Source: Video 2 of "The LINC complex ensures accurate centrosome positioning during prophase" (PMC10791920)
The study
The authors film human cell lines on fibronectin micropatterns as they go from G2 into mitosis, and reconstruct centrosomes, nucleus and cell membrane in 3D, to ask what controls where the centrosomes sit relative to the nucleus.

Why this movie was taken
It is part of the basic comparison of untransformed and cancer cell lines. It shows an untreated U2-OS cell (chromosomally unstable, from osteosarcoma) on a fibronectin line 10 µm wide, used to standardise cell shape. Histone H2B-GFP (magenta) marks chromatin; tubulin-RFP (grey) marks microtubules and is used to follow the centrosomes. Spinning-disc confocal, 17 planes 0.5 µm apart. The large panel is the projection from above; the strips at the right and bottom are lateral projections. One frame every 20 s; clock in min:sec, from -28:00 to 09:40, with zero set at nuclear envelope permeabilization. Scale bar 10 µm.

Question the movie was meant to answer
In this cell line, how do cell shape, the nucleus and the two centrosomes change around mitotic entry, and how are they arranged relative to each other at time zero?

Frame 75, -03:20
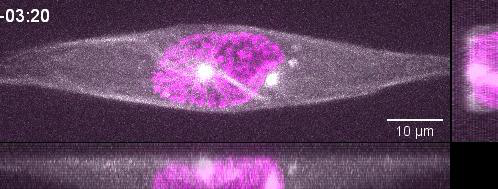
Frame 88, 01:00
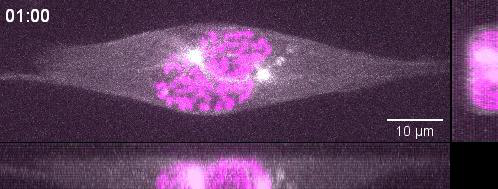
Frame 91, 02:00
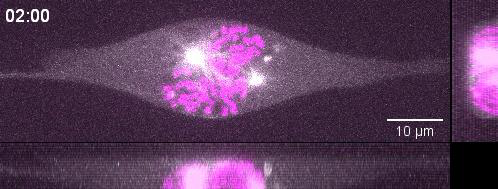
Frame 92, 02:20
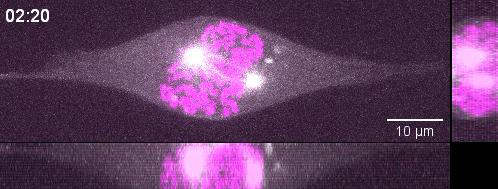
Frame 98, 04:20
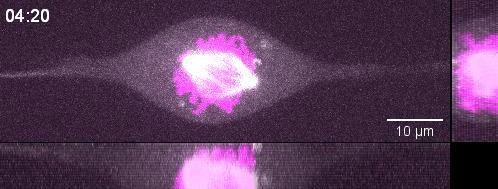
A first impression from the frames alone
A rod-like microtubule bundle pivots with the centrosome and may push it across the nucleus. Frames: from -03:20 to -01:20 one straight tubulin bundle runs from the central centrosome across the nucleus. Its free tip lies close to the opposite nuclear margin and cell edge. By eye its projected length stays near 11-12 µm while it turns by roughly 40°, most of it between -02:20 and -01:20. Over the same interval the centrosome moves about 4 µm to the nuclear margin on the other side, away from the tip. The bundle has largely faded by -00:20. Established: microtubules pushing on a barrier can move asters, and dynein on the envelope or cortex can pull them. Inference: near-constant length with motion away from the tip fits a bundled strut bearing on the far cortex or nuclear rim. This would be a pushing input to late prophase centrosome placement, separate from Eg5 sliding between the two asters. The earlier notes ruled out a strut between the centrosomes but did not consider one between a centrosome and the far cell edge. Passive co-rotation of a bundle on a dynein-pulled centrosome remains possible.

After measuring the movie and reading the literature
Two microtubule bundles trade places, not one rod
Just before this one cancer cell's nuclear envelope opens, a centrosome moves about 4 µm across the nucleus, and what looked like one stiff rod swinging round is a first bundle that stays nearly still plus a second that takes over; the movie cannot tell whether the bundles push the centrosome or trail behind it.

Cause is untested: cutting a bundle, tracking its tip in 3D against a cortex marker, or blocking dynein cannot be done with this movie. What follows is one U2-OS cell, with one other cell for comparison.

In the last minutes before its nuclear envelope opens, the cell moves one centrosome from the middle of the nuclear face to the upper margin: 4.1 µm between frames 74 and 82, at up to 2.9 µm/min, while the nuclear centroid stays put. A conspicuous microtubule bundle runs from it to the opposite side. The first reader saw a rigid rod that pivots and may push.

There are two bundles. The first is bright from frame 73 and turns from 20° to 47° by frame 80, where it stops. A fainter line at 60-63° is already present in frames 76-78 and becomes bright at frames 80-81; both are visible together to frame 86. The last part of the apparent turn is a change of bundle. Nor does the first swing as a rod: its body stays at 79-85 px at one column while the centrosome moves over 20 px, and only the inner end bends, then seems to come away. Both lie over chromatin-poor grooves. Length is not constant if the tips are fixed.

Against a push: the centrosome moved the same way before the straight bundle appeared, approached the bundle's tip while it brightened, and later moved about 47° off its axis. For a push: 9 of 13 counted steps, including 5 of 5 fast ones, go away from the brightest bundle, and the fastest step starts when it is brightest. In a SUN1-depleted RPE-1 cell the count is 11 of 15. A bundle trailing a pulled centrosome would give the same counts. Lower envelope dynactin in U2-OS counts against strong pulling.

I slightly favour pulling along a nuclear groove (0.42) over pushing by growing bundles (0.35); the single braced rod is unlikely (0.05). 

Of five other movies, one has similar bundles and none a clear rod pivot. Figure 1A prints what appears to be this cell, with one bundle at -240 s and two at 0 s; I found no comment on them. Single U2-OS frames in Fig S2 show no evident long rod. Stiff 2020 already proposed a polymerization push in prophase. What remains is a modest description: two bundles in succession, in one cell.

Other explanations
1. Pushing by growing bundles, especially bundle 2 (about 0.35). For: 20 of 28 counted steps in two cells, and 11 of 12 fast ones, go away from the brightest bundle (autocorrelated, so two cells rather than 28 tests). Bundle 2's end stays near one place while its length grows 7.3 to 10.8 µm. A microtubule-polymerization push is proposed in prophase by Stiff 2020. Against: 8 of 28 steps go toward the bundle; bundle 2 is faint during frames 76-79; contact or load is not shown; trailing gives the same geometry. 
2. The original claim, one constant-length rod braced on the far cortex (about 0.05). Against: two bundles, body of the first nearly stationary, distances grow, motion oblique. 
3. Nuclear shape change carries the centrosome (about 0.15). For: a deep furrow, and the centrosome sinks about 11 px (~2 µm if the strip is isotropic) over frames 60-86. Against: the nuclear centroid hardly moves. 
4. Projection or display artefact (about 0.03). Against: bundles persist over many frames and match grooves in the chromatin signal.

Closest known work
Nearest: PMC7262599 (Stiff 2020; opened). Same: prophase U2OS and RPE-1 centrosomes moved by microtubule polymerization, proposed as a backward push at an actin barrier. Differs: motion is toward the centre under the nucleus, and the passages read describe no single bundle. Left as new: only the description of two successive bundles in nuclear grooves during a margin-directed move, in one cell. 
PMC10791920 (source; opened): envelope dynein via LINC positions centrosomes. 
PMC7348834 (review; opened): microtubule pushing, dynein pulling and actin flow in centring. 
PMC6533735 (not opened; abstract): microtubules pivoting to form bundles in fission yeast; different system. 
Beaudouin 2002 and Salina 2002 (not opened) are cited by the source for envelope invaginations.

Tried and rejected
A straight-ray length measure stopped at 2.1 µm even on bundles plainly seen and was discarded. Ridge tracing merged with the cell edge in several bundle 1 frames; distances to approximate fixed ends were used, which assume those ends. Positions that snapped to whole pixels because of saturation were replaced by blob centroids. Drift rejected: nuclear centroid stable. Chromatin was estimated as red minus green and fails where tubulin saturates. My first report argued that peak speed came as bundle 1 dimmed; withdrawn, because that step begins at the brightest frame, 78. The away/toward count has arbitrary cut-offs for contrast and speed, takes only the brightest bundle, and its cut-offs differ between the two movies (30 and 25).

